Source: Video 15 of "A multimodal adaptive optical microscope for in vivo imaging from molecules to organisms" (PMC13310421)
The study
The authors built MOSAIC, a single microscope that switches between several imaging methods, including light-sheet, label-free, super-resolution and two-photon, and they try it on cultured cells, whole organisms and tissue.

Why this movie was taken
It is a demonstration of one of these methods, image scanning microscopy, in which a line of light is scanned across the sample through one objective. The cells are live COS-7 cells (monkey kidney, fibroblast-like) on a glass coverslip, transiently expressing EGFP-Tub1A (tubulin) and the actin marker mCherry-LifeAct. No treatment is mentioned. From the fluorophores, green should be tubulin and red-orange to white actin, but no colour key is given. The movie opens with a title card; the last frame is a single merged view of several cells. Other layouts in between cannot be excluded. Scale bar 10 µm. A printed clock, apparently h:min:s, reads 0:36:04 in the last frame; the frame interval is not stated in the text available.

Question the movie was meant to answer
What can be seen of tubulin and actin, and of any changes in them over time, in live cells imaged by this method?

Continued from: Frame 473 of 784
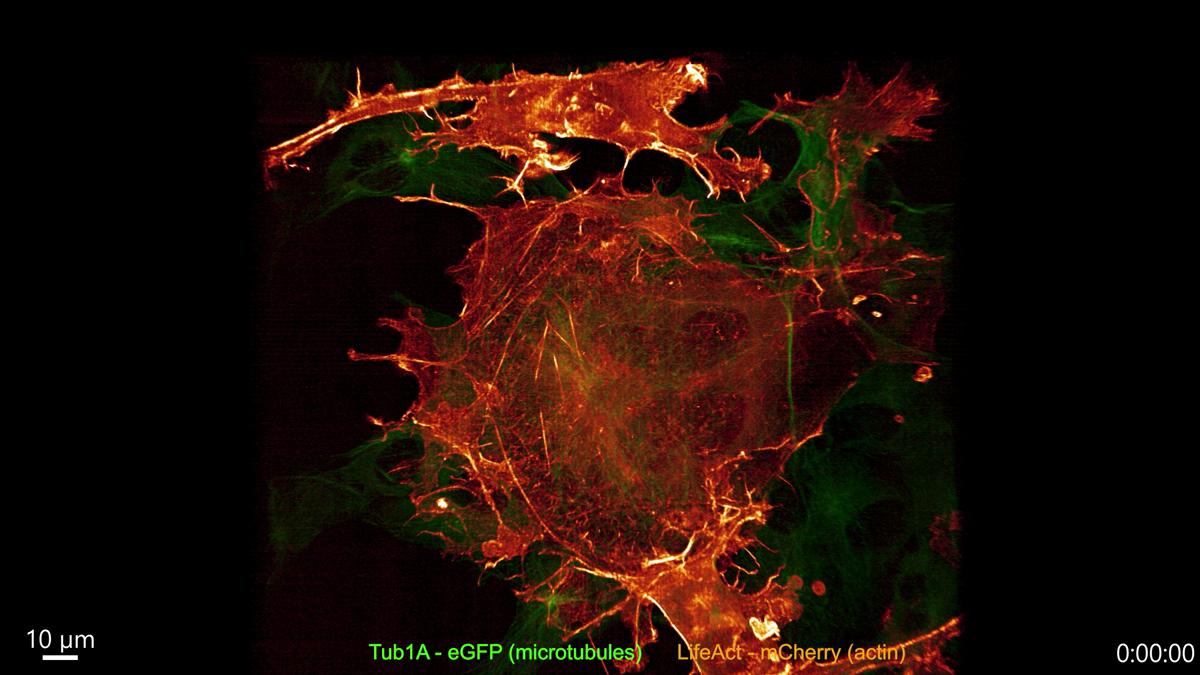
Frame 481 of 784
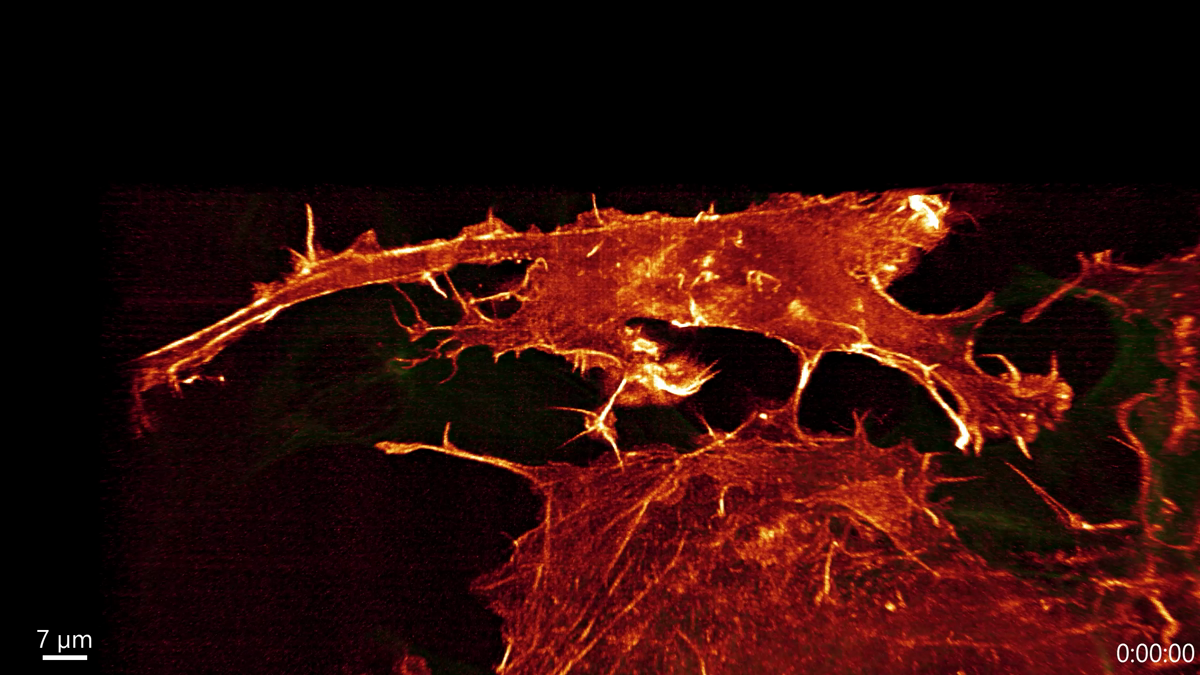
The COS-7 cells have not moved: the clock still reads zero, and the view is closing in on the LifeAct-rich upper cell and its border with the central cell while the tubulin display fades almost completely.

At this scale, the upper cell shows several actin arrangements at once. Long bundles run along its tapered arm, which could be a trailing tail or a stable extension. Bright arcs line the concave gaps, as expected for cortex under tension between anchored points. A fan of splayed filaments on its lower side is probably a ruffle or small protrusion. The puncta I described on this cell as microvilli or tiny ruffles now include short, curved ridges, favouring small dorsal ruffles or membrane folds there.

One branched actin strand reaches the central cell's upper margin, probably an adhesive contact or retraction fibre, though overlap cannot prove attachment. The fan and the thin spikes are the likeliest structures to move once the clock starts.

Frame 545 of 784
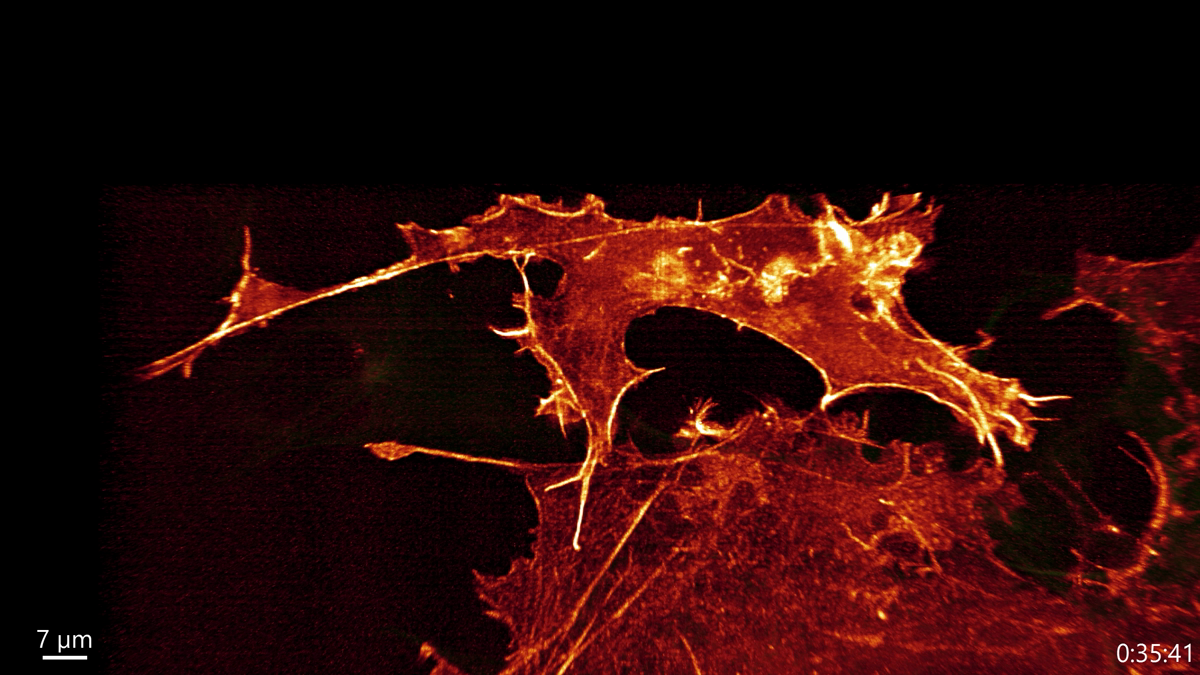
The upper COS-7 cell continually remodels its margin while keeping its main anchors, and over nearly 36 minutes it reshapes without moving off. The image renews only about every 3.5 minutes, so each stage is a separate snapshot. Its tapered arm keeps the same tip but narrows to a thin cable with a small web, as expected if side protrusions retract while the tip adhesion holds. On the way, folds near its base round into a ring 3 to 4 µm across at 11 minutes that is an open loop by 15, probably a collapsing ruffle.

The fan on its lower side becomes part of a process reaching the central cell. Its end is a compact tuft at about 15 minutes, spreads over the neighbour as a diamond-shaped fan by 21 and narrows to a bright strand by 25. A hole beside it, open by 8 minutes, merges with the next gap between about 18 and 21 under one smooth arc, probably shaped by cortical tension.

Bright actin folds, at first on the upper right-hand arm, reach the lower arm by 11 minutes, form a broad rosette over the body at 25 to 31 and then lie nearer the upper margin. This fits successive dorsal ruffles, probably Arp2/3-driven, though nothing here shows fluid uptake.

The central cell's puncta change, but its long stress fibres largely persist. My expectation that thin spikes would move was too broad: its bulb-tipped left spike stays anchored throughout.

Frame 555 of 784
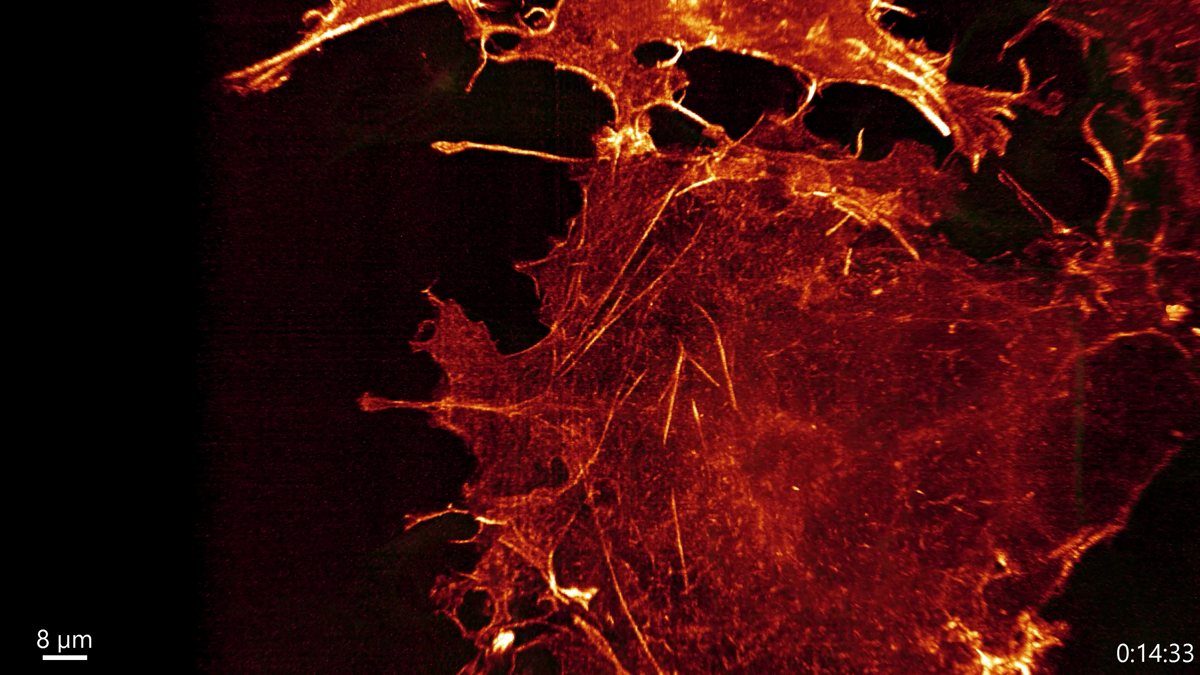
The COS-7 cells have not reversed their behaviour: the clock falls from 37:55 through 25:16 to 14:33, so the recording is being replayed backwards as the view shifts to the central cell. Before that, the clock ran from 35:41 to 37:55 over one held image, so those two minutes are not evidence of quiet cells.

In true time order, the upper cell's lower process ends at 14:33 in a bright actin tuft on its neighbour's margin; by 25:16 it carries a long strand over that neighbour. The forward pass already showed the step between, a fan at about 21 minutes, so actin probably reorganises there from a protrusive tuft into a bundle.

The central cell combines stable and changing actin. Its straight, tapered bundles hold similar positions at 14:33 and 25:16, supporting anchored ventral stress fibres, and its bulb-tipped spike persists. Meanwhile its left lobe changes from a looped, frilled edge to a pointed corner, probably by local retraction between adhesions.

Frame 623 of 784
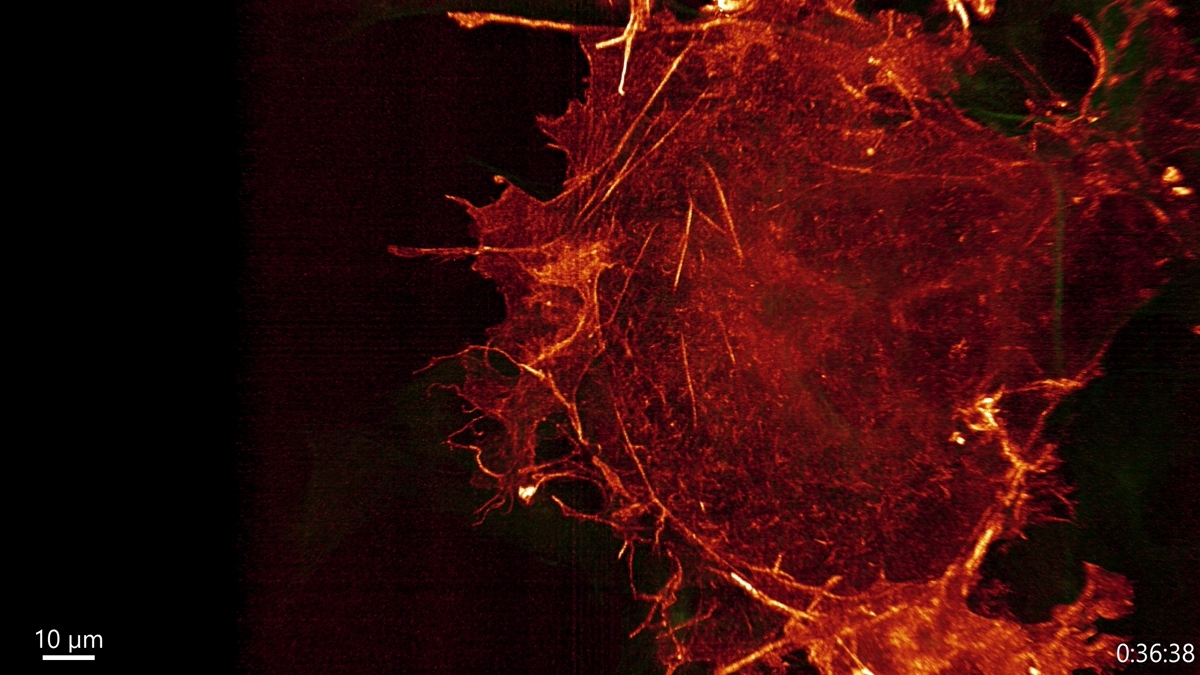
The central COS-7 cell reshapes its margin around a stable internal scaffold as the clock runs forward from 3:35 to 36:38. Its V-shaped stress fibres stay within about 0.5 µm of their place, and the long lower-left cable, left spike and a bright actin clump largely persist, fitting lasting anchorage. Between them, the left lobe loses its frilled edge after 17 minutes, and the lower-left webs narrow into branching strands, probably retraction fibres left as membrane withdraws.

Actin behind that edge reorganises in turn. A star-shaped focus present at 3:35 and 10:23 loosens by 17:10; a broad patch appears there by 30:45 and is edged by a curved band at 36:38. The star could be an actomyosin node and the patch a dorsal ruffle, but myosin is unlabelled. At the lower margin, a LifeAct-rich sheet has spread over the border by 10:23 and is gone by 30:45, a slow cycle of protrusion and withdrawal. At the lower-right border, a thick ruffled tuft thins into a spiky cable.

The upper process repeats its sequence in this view: the tuft has become a fan at 23:57 with a thin strand inside it, and the strand is clear by 25:19.

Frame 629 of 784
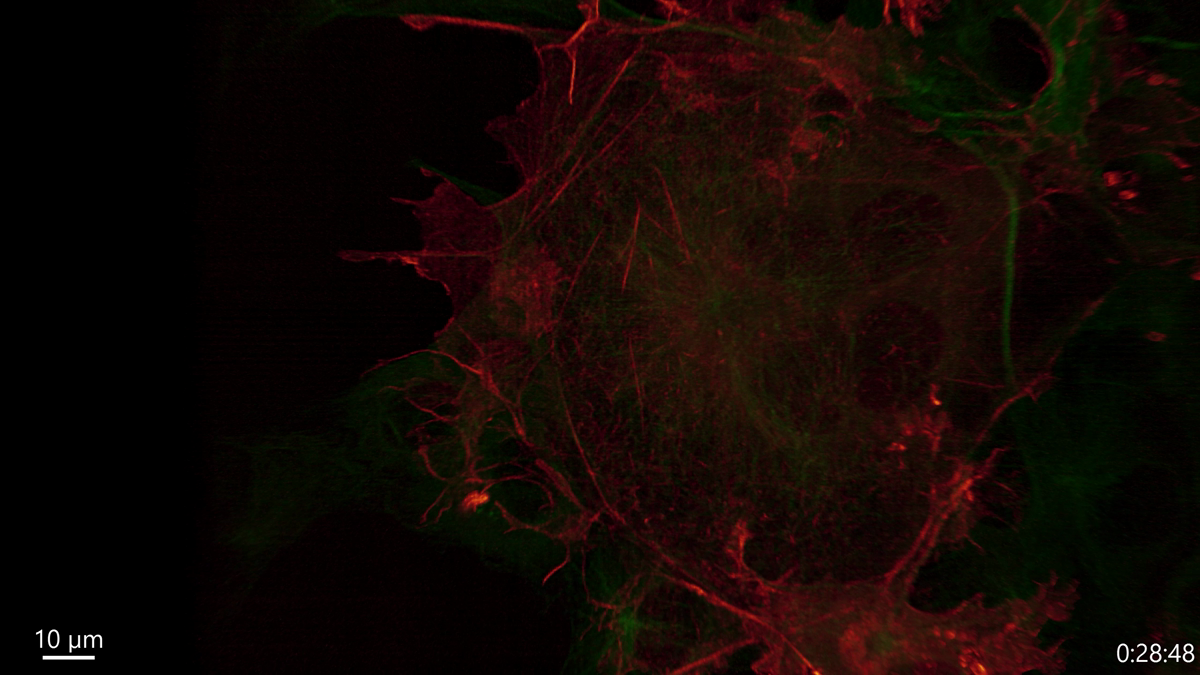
The COS-7 cells have not run their remodelling in reverse: the clock reaches 37:32, then falls through 35:34 to 28:48, so this is another backward replay. LifeAct dims in every cell while tubulin returns, which is a display fade rather than actin loss.

Read in true order, the central cell keeps its anchored framework from 28:48 to 35:34. The V-shaped stress fibres, left spike and lower-left cable hold their arrangement, while weaker actin structures change around them. The patch behind the left lobe is already present at 28:48, and its curved band is clear by 35:34, so the band probably assembles or condenses at the patch's border. A knob on the lower margin gives way to thin spikes, and scattered bright spots near the right border become a larger branched clump, consistent with ruffles folding and reforming.

Returning microtubules fan from the juxtanuclear zone past these bundles. The straight tubulin process on the right also persists, supporting a durable bundle, although its individual microtubules could still be turning over.

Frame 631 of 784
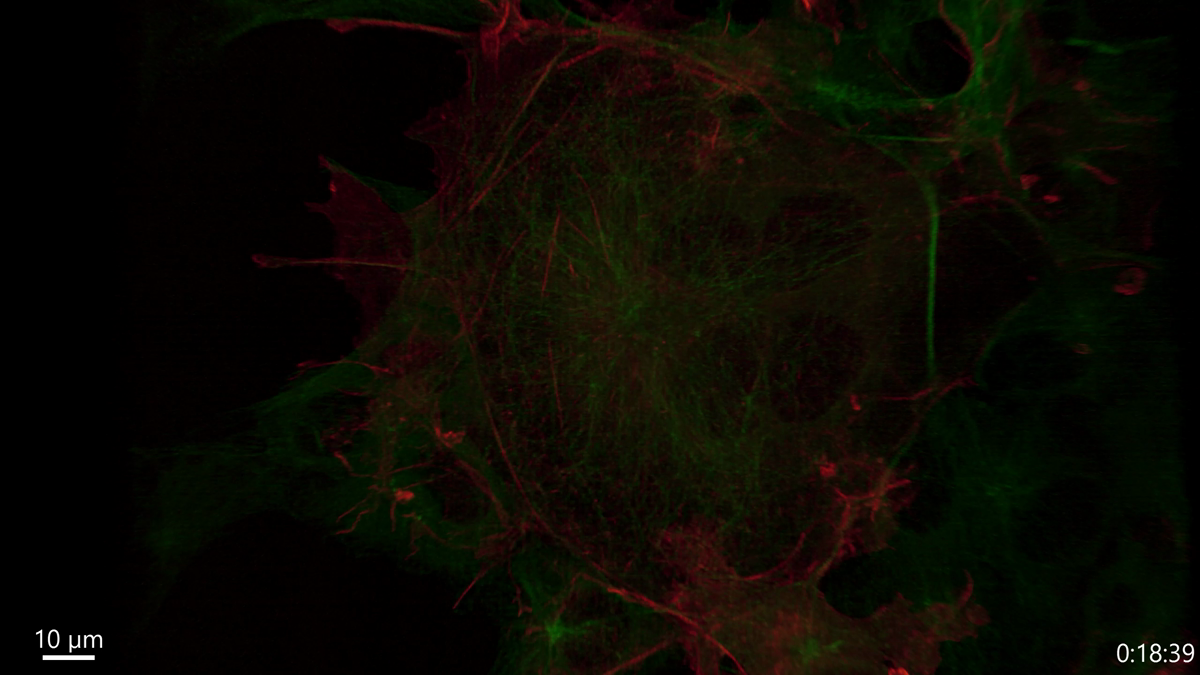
The COS-7 cells are still being replayed backwards, from 28:48 to 18:39, so in true order they remodel their lower contacts around lasting anchors. At 18:39 a broad LifeAct-rich sheet overlaps the central cell's lower margin. By 28:48 it has withdrawn to a concave edge with an upright knob, so the knob noted earlier is probably a remnant of that sheet rather than a new protrusion. Along the lower-right border, a branched, frilled tuft becomes a straighter double cable with side spikes, probably as ruffles collapse and actin bundles under tension. The patch behind the left lobe is not distinct at 18:39, so it assembles within these ten minutes.

The V-shaped stress fibres and left spike persist. The straight tubulin process still ends near the same actin-lined corner, suggesting a stable attachment there. As the tubulin display returns, the central cell's microtubules radiate from a fairly compact juxtanuclear focus, strengthening the centrosomal reading, though centrosomes remain unlabelled.

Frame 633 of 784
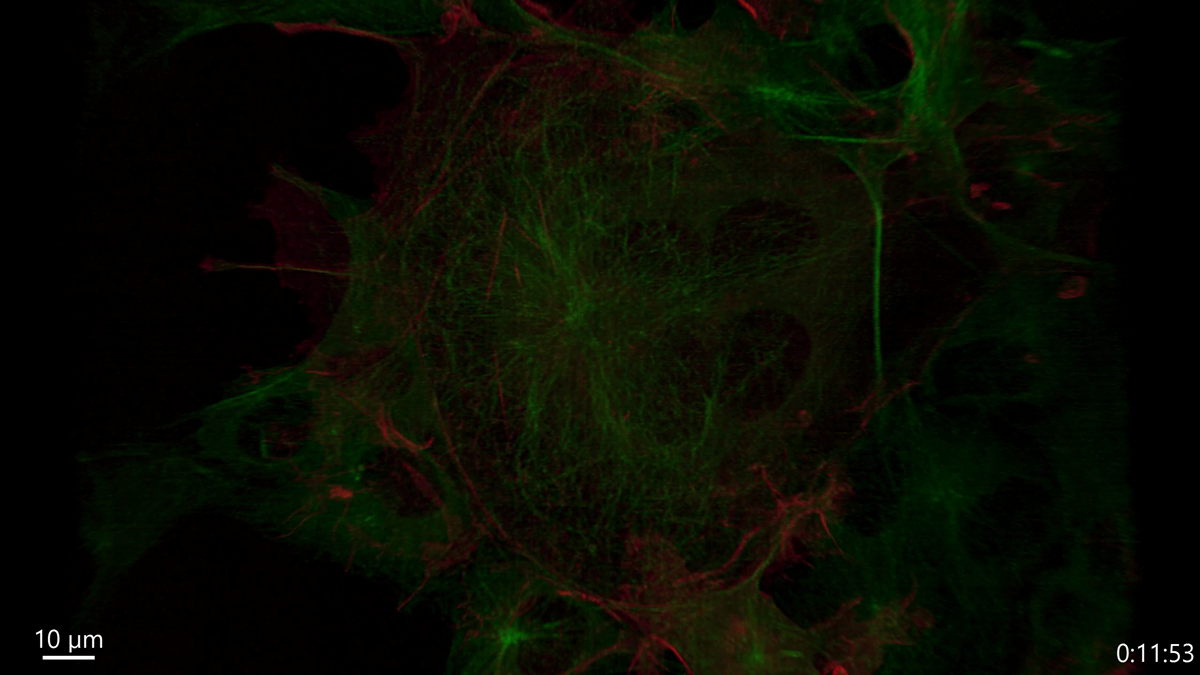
The COS-7 cells are still replayed backwards, from 18:39 to 11:53, so in true order the central cell breaks up parts of its peripheral actin while its microtubule centre holds position. At its lower-right border, the frilled tuft has an inward arm at 11:53; by 18:39 a bright clump lies where that arm ended, probably a remnant left as the ruffle folded and withdrew. A small actin curl nearby becomes a compact spot, and the streaks beside the lower-left cable give way to small clumps. The broad lower sheet is already present at 11:53, so it lasts several minutes before withdrawing.

With tubulin displayed more brightly, microtubules clearly radiate from one juxtanuclear focus and skirt or cross the dark nuclei. A forked bundle beside one nucleus persists, although single growing ends cannot be followed across such long gaps. My suggestion of several separate organising centres now looks less likely, though tightly clustered centrosomes would look the same.

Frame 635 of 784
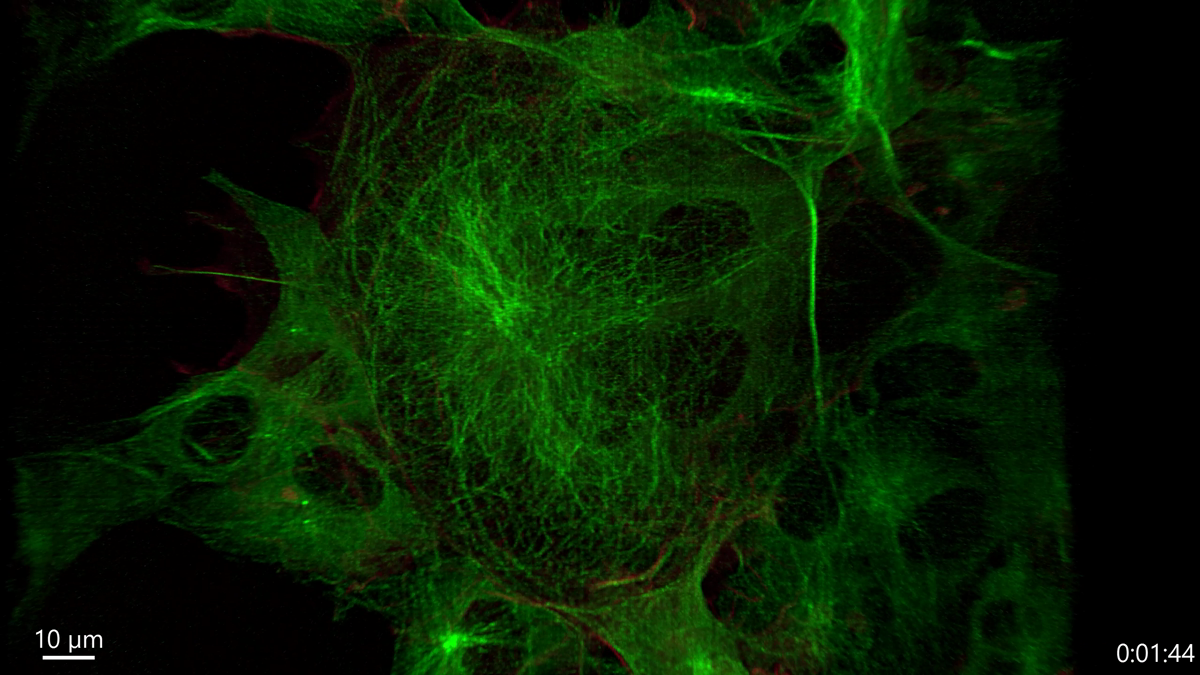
The COS-7 cells are still being replayed backwards, from 11:53 to 1:44, so in true order the central cell rearranges its microtubules around one slowly shifting centre. At 1:44, two dense sheaves meet at the juxtanuclear focus, one running up and left and the other down toward the nuclei. By 11:53 the array looks more evenly radial, and the focus lies about 3 µm nearer the nuclei while the straight tubulin process and left spike hold their places. This suggests one organising centre whose filaments splay or turn over, perhaps with motors separating bundles. Some of the shift could be apparent, because the brightest point of a sheaf need not be its origin, and tubulin is displayed more strongly at 1:44, which could exaggerate the sheaves. The elongated hub I described at clock zero was therefore probably a real early arrangement as well as a depth effect.

Long microtubules curve along the left border beside the actin cable, perhaps deflected by it or by the cell edge. LifeAct is now nearly faded out, so weak or missing ruffles cannot be read as actin loss.

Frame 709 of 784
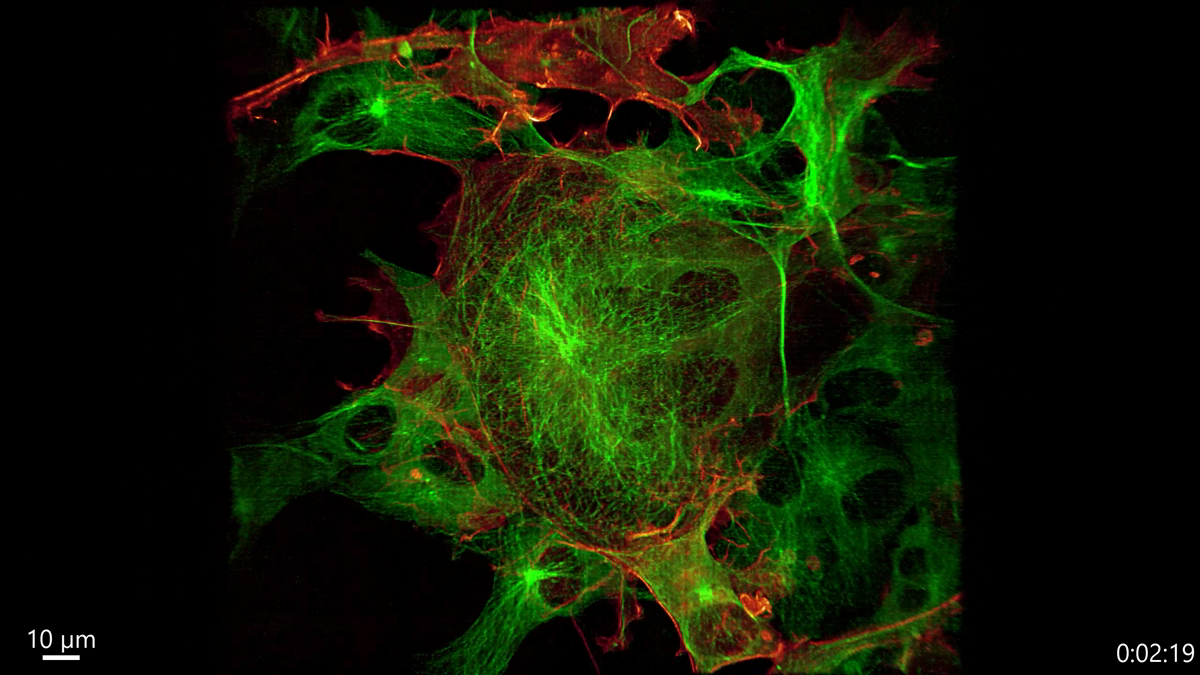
The central COS-7 cell turns its microtubule array from a lopsided brush into a more even star over about 35 minutes, now confirmed in forward time. At 7:00 a dense sheaf still runs up and left from the juxtanuclear focus, so it was not just an effect of the stronger tubulin display. It splays into a fan by 15:13, and filaments surround a compact focus more and more evenly from 22:28 to 36:58. The opposite sheaf condenses into a curved bundle past the nuclei. Over the pass the focus drifts about 6 µm toward the nuclei, while the straight process stays within about 1 µm. In cultured cells, dynein pulling on microtubules is the main force that centres centrosomes (PMC7348834), so rebalanced pulling as the array evens out could explain the drift. The sampling cannot separate regrowth from sliding.

The straight tubulin process persists, bending near its upper branches. Below, the lower cell's arm narrows from a broad wedge to a thin, microtubule-filled process, matching the actin tuft's change to a cable. The left spike carries tubulin as well as actin, although the sheet it crosses is poor in tubulin.

At 2:19 the early sheaf is back because the clock has returned to an early time, not because it regrew; LifeAct's return is likewise a display change.

